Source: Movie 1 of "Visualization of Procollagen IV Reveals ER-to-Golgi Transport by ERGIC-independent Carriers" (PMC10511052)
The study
The authors put a cysteine-free green fluorescent protein (cfSGFP2) into the human collagen IV α1 chain and film it in living HT-1080 human sarcoma cells, which also make their own collagen IV, to study how procollagen IV travels between the endoplasmic reticulum (ER) and the Golgi complex.

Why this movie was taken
It follows the tagged protein after the green signal in the Golgi area was bleached with a laser, so that material arriving at the Golgi can be told apart from material leaving it. Cells transiently express cfSGFP2-col4a1 (green, the only channel); ascorbic acid was added to start procollagen export, and the pre-bleach image was taken about 45 min later. Single panel, confocal microscope with deconvolution (Leica SP8 LIGHTNING), one frame every 3 s; the printed clock runs from 10:36 to 12:03 (read as min:s; whether its zero is the bleach is not certain). Scale bar 5 µm. The bleached area is not marked in the frames shown.

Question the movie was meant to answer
After the Golgi area is bleached, in what form does the tagged procollagen IV move in the cell, where does it go, and does signal return to the bleached area?

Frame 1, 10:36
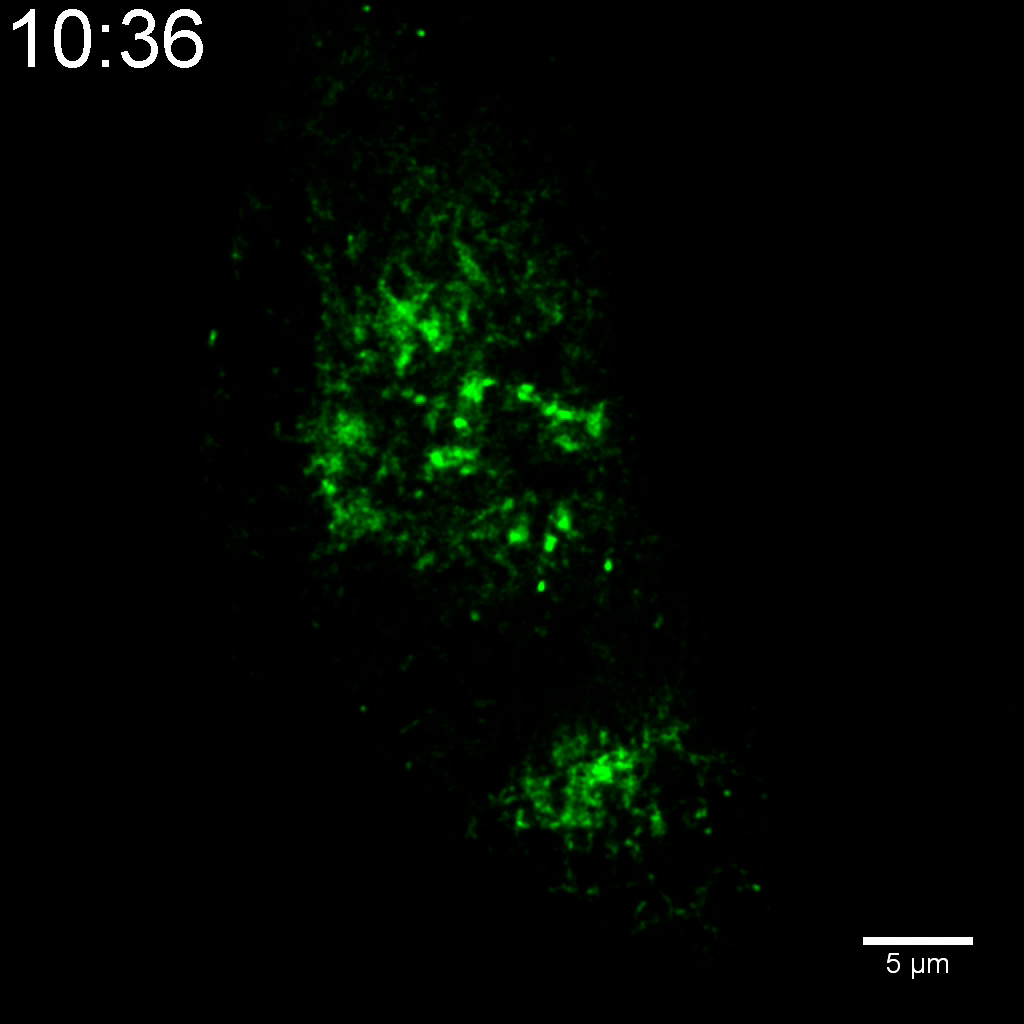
This HT-1080 cell is making collagen IV, with tagged α1 chains added to its own supply. From other work, two α1 chains and one α2 chain fold in the ER into a trimer roughly 400 nm long, too long for a standard 60-90 nm COPII vesicle. Prolyl hydroxylases need ascorbate to stabilise the helix, so adding ascorbate lets stalled procollagen fold and leave through ER exit sites. The export factors depend on the collagen and the cell: TANGO1 helps load several procollagens, whereas for procollagen IV in HT-1080 cells SAR1 and the fusion factor SLY1/SCFD1 are the ones reported as needed (PMC11930776). How the cargo then reaches the Golgi is debated: large carriers, small vesicles, tubules or direct contacts between exit sites and the Golgi. Bleaching the Golgi pool makes any signal that reappears there a sign of delivery from outside, although unbleached Golgi elements could also move in.

At this moment much of the tagged chain still sits in a fine, faint meshwork, most likely ER, with denser patches in the cell body and in a separate mass toward one end. Brighter elements about 1-5 µm long lie in the central region and are probably surviving or refilled Golgi pieces or accumulations at exit sites; one marker cannot separate these. Compact puncta of about 0.5 µm near the lower edge of this region are candidate carriers, but a still frame shows neither their direction nor whether the Golgi has begun to recover.

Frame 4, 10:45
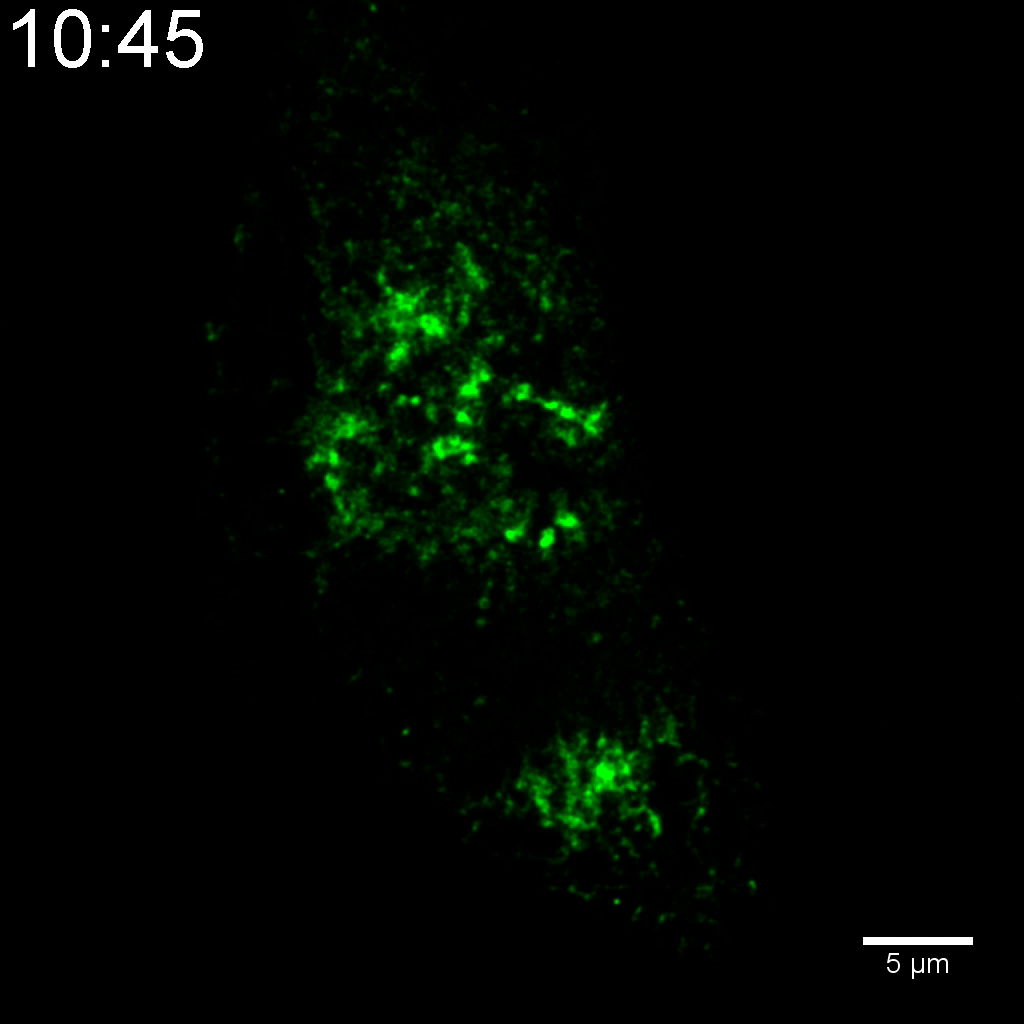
Small, mobile carriers appear to be moving tagged procollagen around larger compartments that stay put, which supports the earlier reading of the compact puncta. One punctum starts about 2 µm from a pair of bright elements at the edge of the central region. It moves to within about 1 µm of them in 3 s (roughly 0.4 µm/s), drops back a similar distance, and is gone by 10:45. Its neighbour drifts outward less than 1 µm, dims and also disappears. Another bright punctum shows up beside the separate mass for one frame only.

Stop-and-go reversals like this would fit motors pulling in both directions along microtubules, though at 3 s spacing one punctum could be mistaken for another. The pair does not clearly brighten, so the loss more likely means departure from the focal plane than fusion, which remains possible. The larger elements hold their positions and only reshape slightly. Neither Golgi delivery nor recovery is visible yet.

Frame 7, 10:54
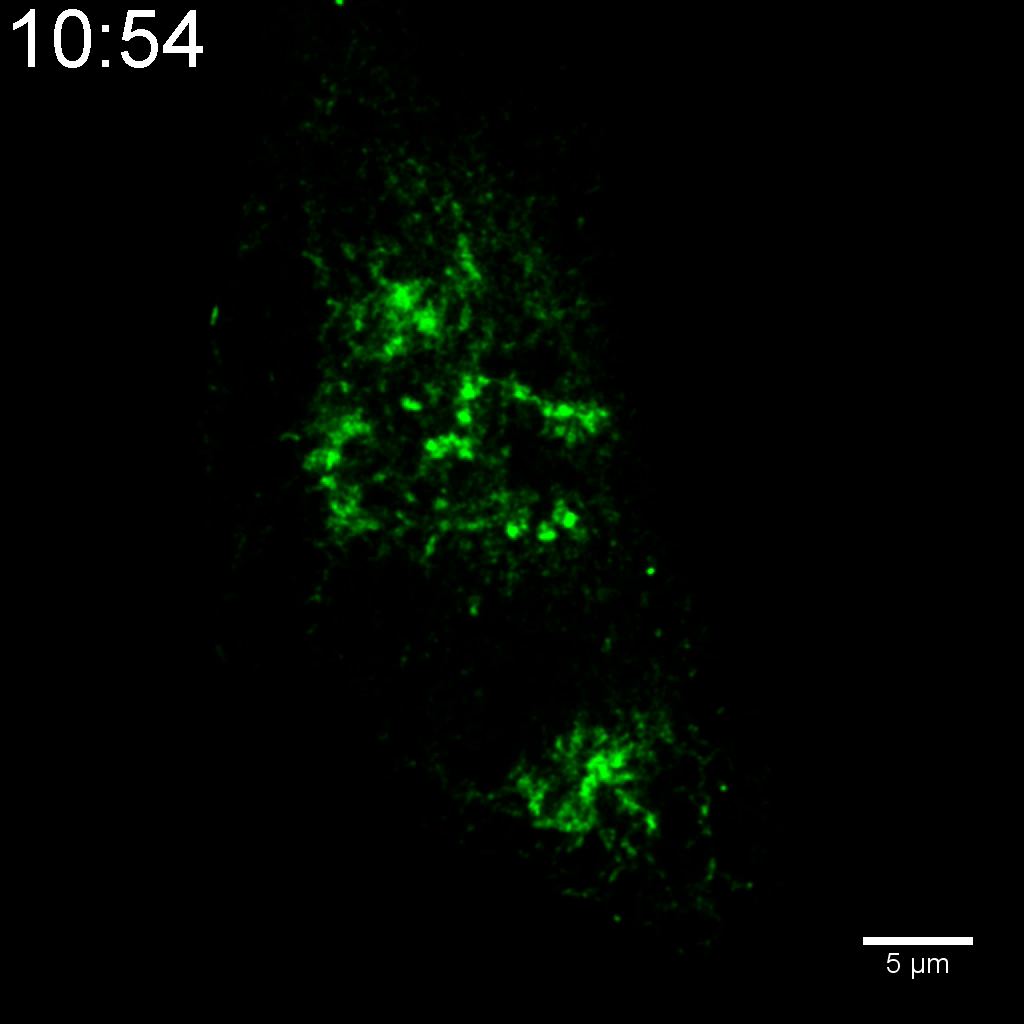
Small procollagen-containing compartments inside the cell body may now be joining, the first candidate for fusion so far. Two puncta about 0.6 µm apart keep their spacing until 10:48, close up by 10:51, and form one short body about 1 µm long at 10:54. In other cells, ER-derived carriers often tether and fuse on their way to the Golgi. Here, two docked carriers or a single tilting dumbbell would look the same, and the marker does not show whether they are pre- or post-Golgi.

Other likely carriers work at the periphery. A short rod at the cell margin shifts only about 0.6 µm in 3 s, a punctum beside the separate mass stays nearly still from 10:51, and a bright one appears between that mass and the cell body only at 10:54, so its direction is unknown.

The larger elements, including the three near the lower edge, stay put and reshape. The dark gaps between them do not fill, so recovery is still not evident.

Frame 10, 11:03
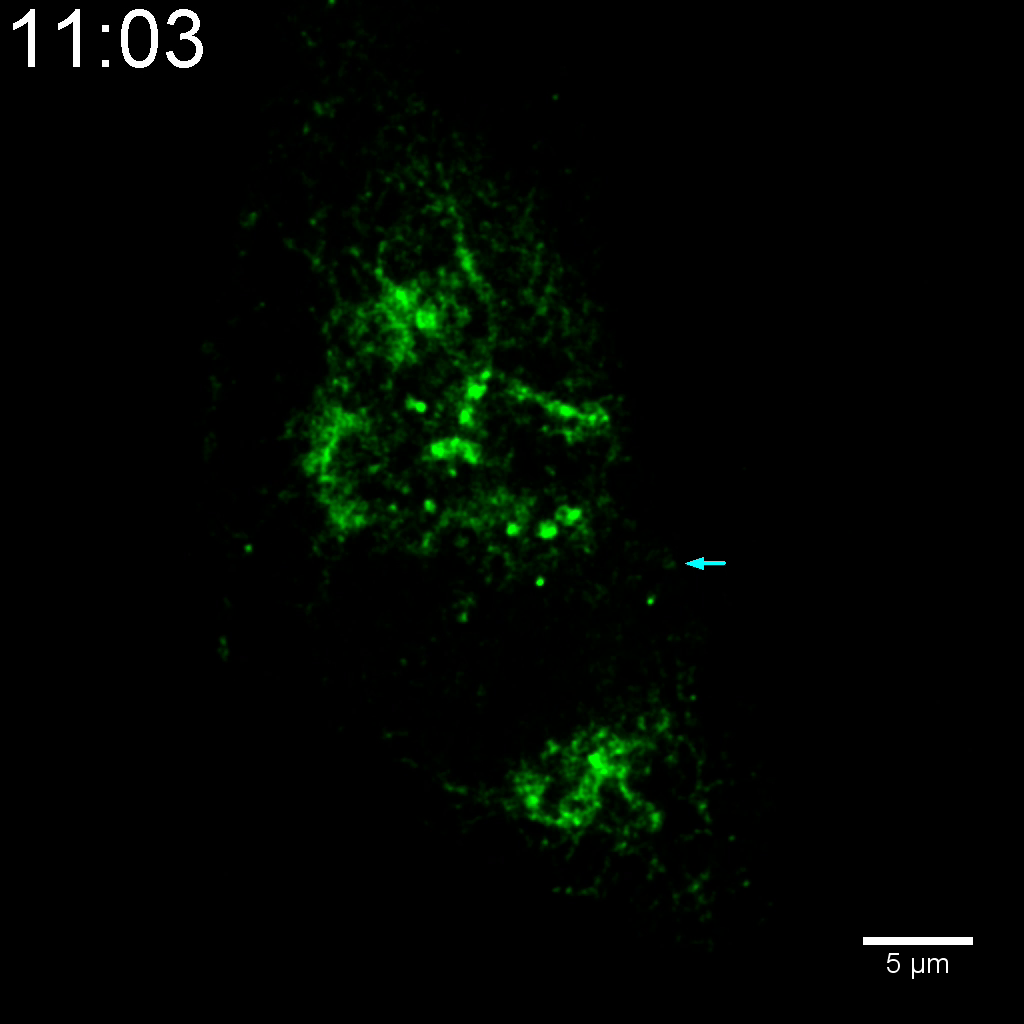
Small procollagen carriers now cross the gap between the separate mass and the cell body, and one heads for the central region. It lies about 3.7 µm from the three bright bodies at the region's lower edge at 11:00 and about 2.4 µm away at 11:03. Its speed of roughly 0.5 µm/s fits microtubule motors. A second punctum in the gap barely moves over the same 3 s, so this is not drift of the whole cell. Neither can be traced securely to earlier puncta, so origin is unknown, and approach is not yet delivery.

The authors' arrow marks only a very faint spot here, perhaps a carrier dim or out of focus.

A thin strand several micrometres long now reaches a central element, but in this frame only; it could be an ER or Golgi tubule coming into focus.

The 10:54 body looks two-lobed again, which weakens the fusion reading and favours docked carriers or a tilting dumbbell. The larger elements stay put, with no clear recovery.

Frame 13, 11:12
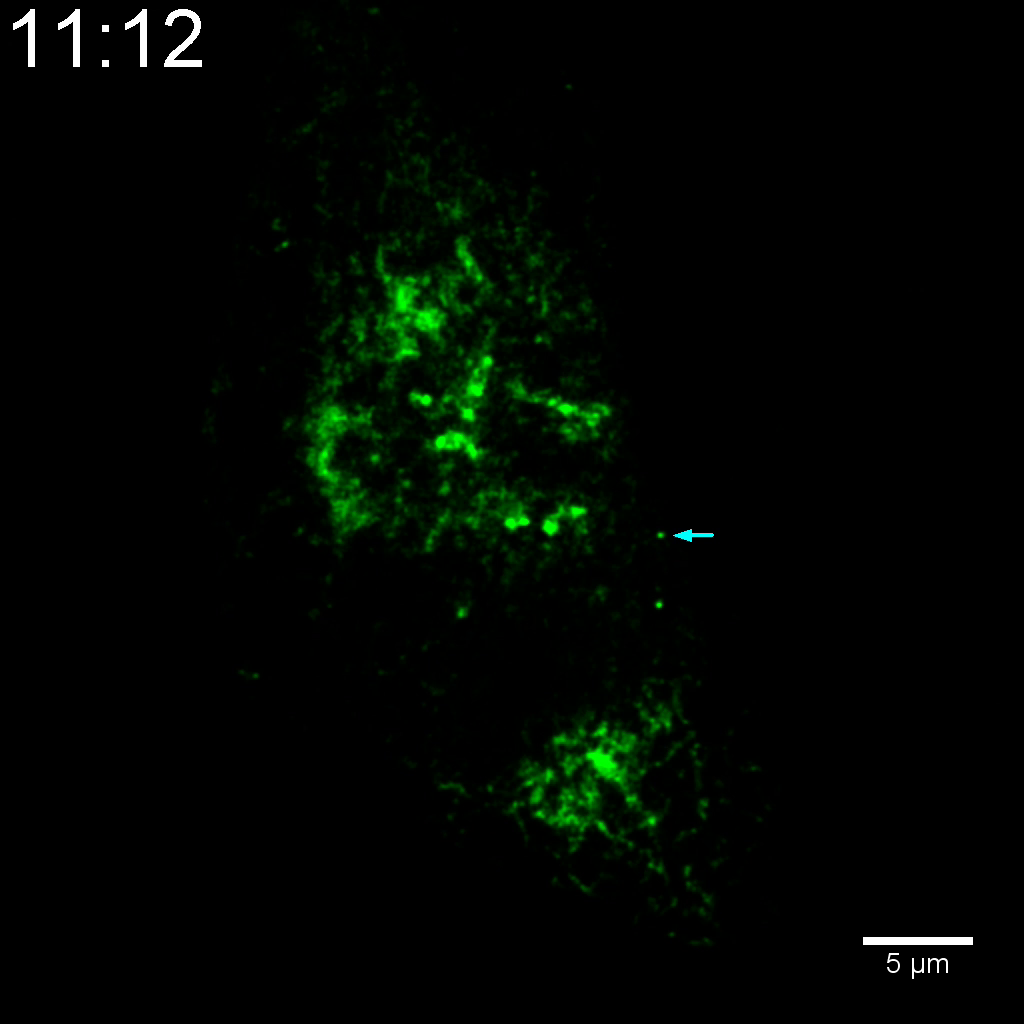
A small procollagen carrier has now reached one of the three bright bodies at the lower edge of the central region, the first likely docking of this movie. The punctum that was approaching at 11:03 covers about 0.7, 1.3 and 1.0 µm in successive 3 s steps. By 11:12 it is gone from the gap, and the nearest body has gained a second lobe about 0.6 µm from its centre. The continuous path makes arrival more likely than chance reshaping. Because the lobes remain distinct, this is contact rather than proven fusion, and the body could be Golgi, an intermediate compartment or an exit site.

The arrowed carrier brightens, probably as it comes into focus, and moves inward. It barely shifts until 11:06, then covers about 0.5 and 1.1 µm, ending nearly 4 µm from the closest body. Its neighbour slips back and returns, so transport is intermittent and specific to each carrier. One such arrival produces no clear regional recovery.

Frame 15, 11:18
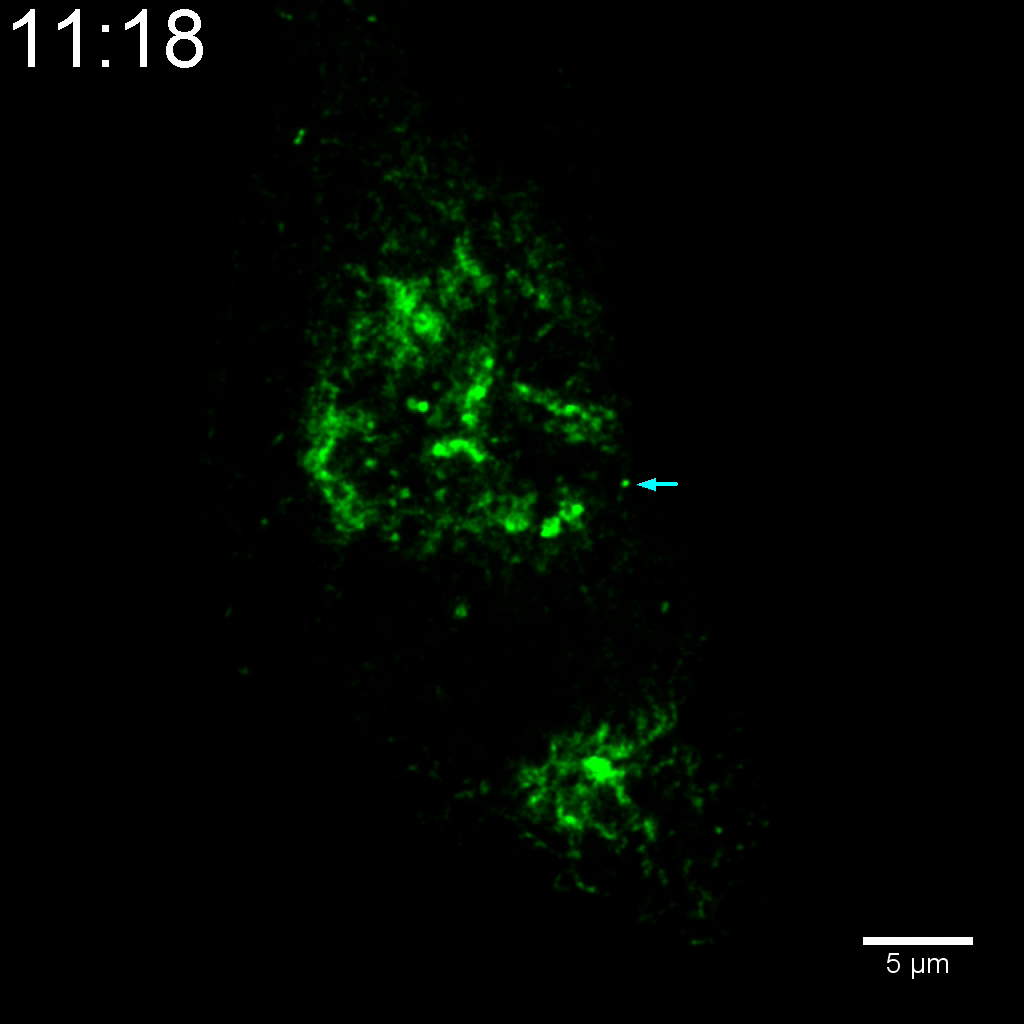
The arrowed procollagen carrier now makes a faster run along the edge of the cell body, the clearest directed transport so far. It covers about 0.9 µm and then 2.0 µm in successive 3 s steps, so it speeds up to roughly 0.7 µm/s, well within the range of microtubule motors, while its neighbour in the gap dims and moves less than 1 µm. It stays a single compact punctum with no visible tubule linking it to other compartments. It ends about 2.5 µm from the nearest lower-edge body, but its path turns to run alongside the central region, so its target is still open.

The docking proposed at 11:12 now looks transient or doubtful. The second lobe is gone by 11:15, as a bright punctum appears just over 1 µm away beside the middle body. By 11:18 that punctum has gone and the middle body extends toward its former place. The carrier may have detached and joined this neighbour, though a second carrier or loss of focus could look the same. There is still no clear regional recovery.

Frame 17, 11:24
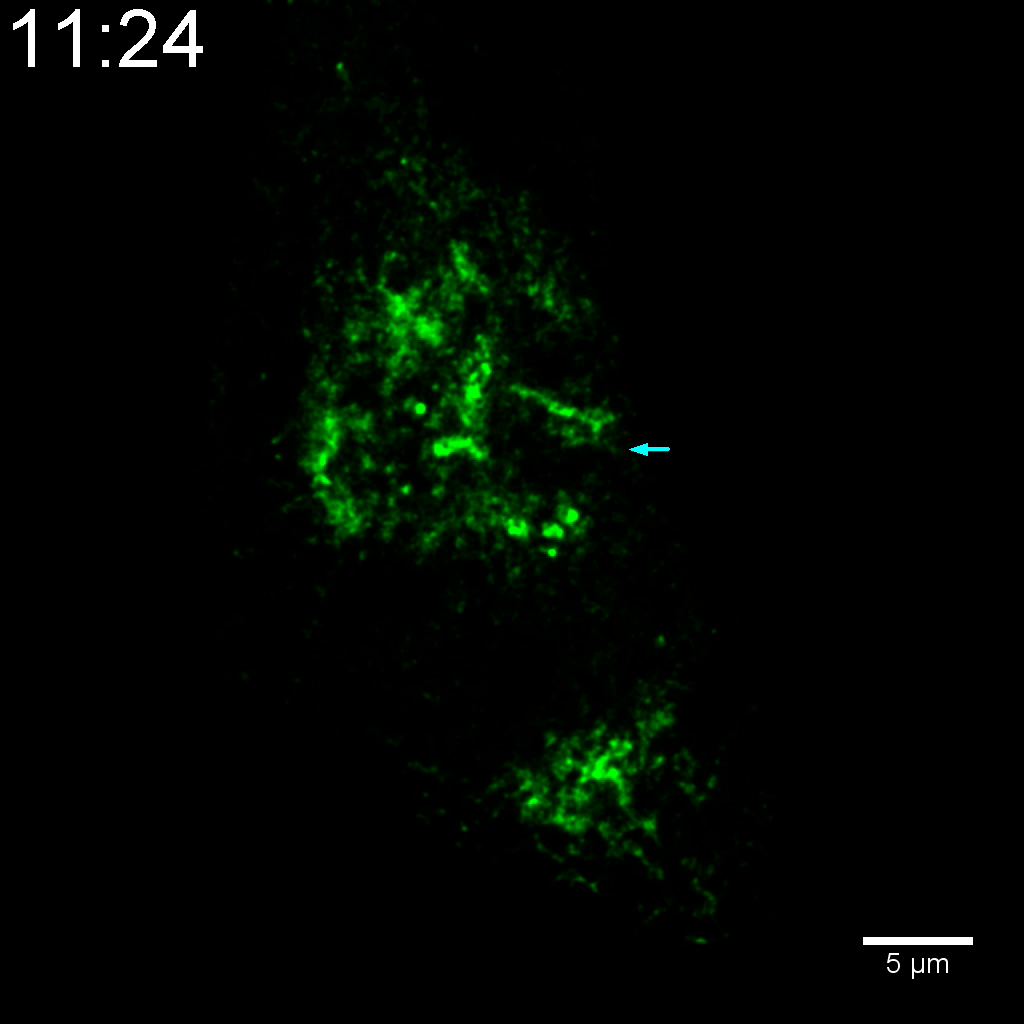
The arrowed procollagen carrier slows and turns inward near the outer end of the long, strand-like element, now its most plausible target. It covers about 1.4 µm by 11:21, then less than 0.5 µm, ending roughly 1-1.5 µm away. It is almost at background level, so it could be leaving focus, and delivery cannot be claimed. Its former neighbour moves the other way, about 1.5 µm toward the separate mass, so traffic here runs both ways.

At the lower edge, the middle body grows a small extension at 11:21, and by 11:24 a distinct punctum sits about 1 µm from it. The body loses nearly one carrier's worth of signal as the punctum separates, so detachment of a carrier that joined by 11:18 fits better than a new one entering focus. This favours reversible contact over full fusion. The innermost of the three bodies is now about half again as bright as before 11:12, while its two neighbours are little changed; cargo may be collecting there, though a shift of that body into focus would look similar.

Inside the cell body, one member of the paired puncta dims but still shows as a faint lobe about 0.6 µm from its partner, so the pair has not fused. The other large elements show no clear recovery.

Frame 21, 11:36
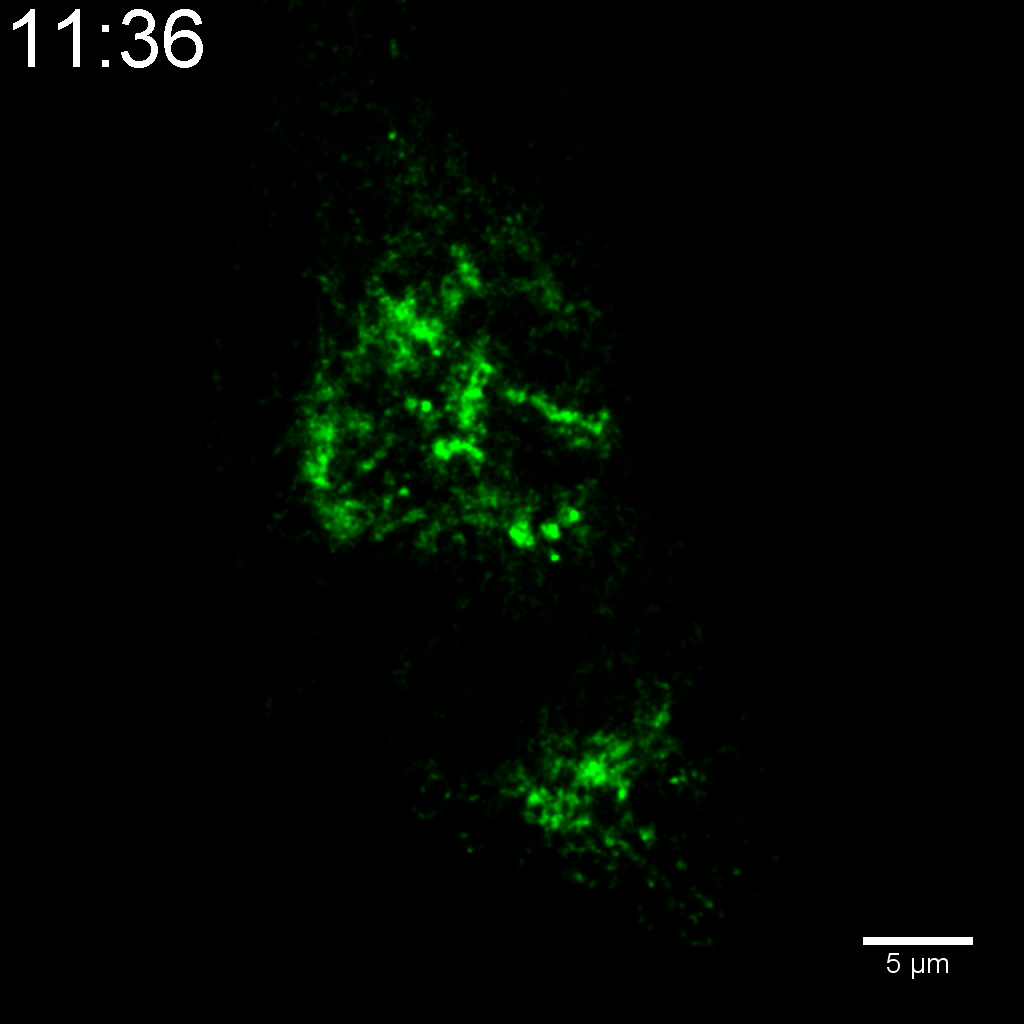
One of the lower-edge bodies now holds clearly more procollagen, the first lasting local gain of signal in this movie. The innermost of the three covers about 1 µm² at 11:33-11:36, against about 0.4 µm² before the contact at 11:12, and its core is about 1.7 times as bright, while its two neighbours stay close to their earlier levels. The extra signal is worth roughly four of the visible carriers, so the single contact seen there cannot supply it. Further carriers from outside the focal plane could, but so could nearby ER or the body itself moving into focus.

The arrowed carrier reaches the vicinity of the outer end of the strand-like element and can then no longer be followed. The arrow advances only about 0.3 µm by 11:27, then the authors drop it. The stop could mean docking and unloading there, but the strand end gains no lasting brightness. One faint carrier might add too little to see, so loss of focus explains this equally well.

The cell-body pair stays two puncta, 0.5-0.7 µm apart, which fits docked carriers or a dumbbell. At the lower edge, the small punctum drifts from 1 to about 1.6 µm from the middle body by 11:30, stays there, then comes back to 1.3 µm, suggesting a local tether or a pause rather than a motor-driven run. The other larger elements reshape only slightly, and no wider recovery is evident.

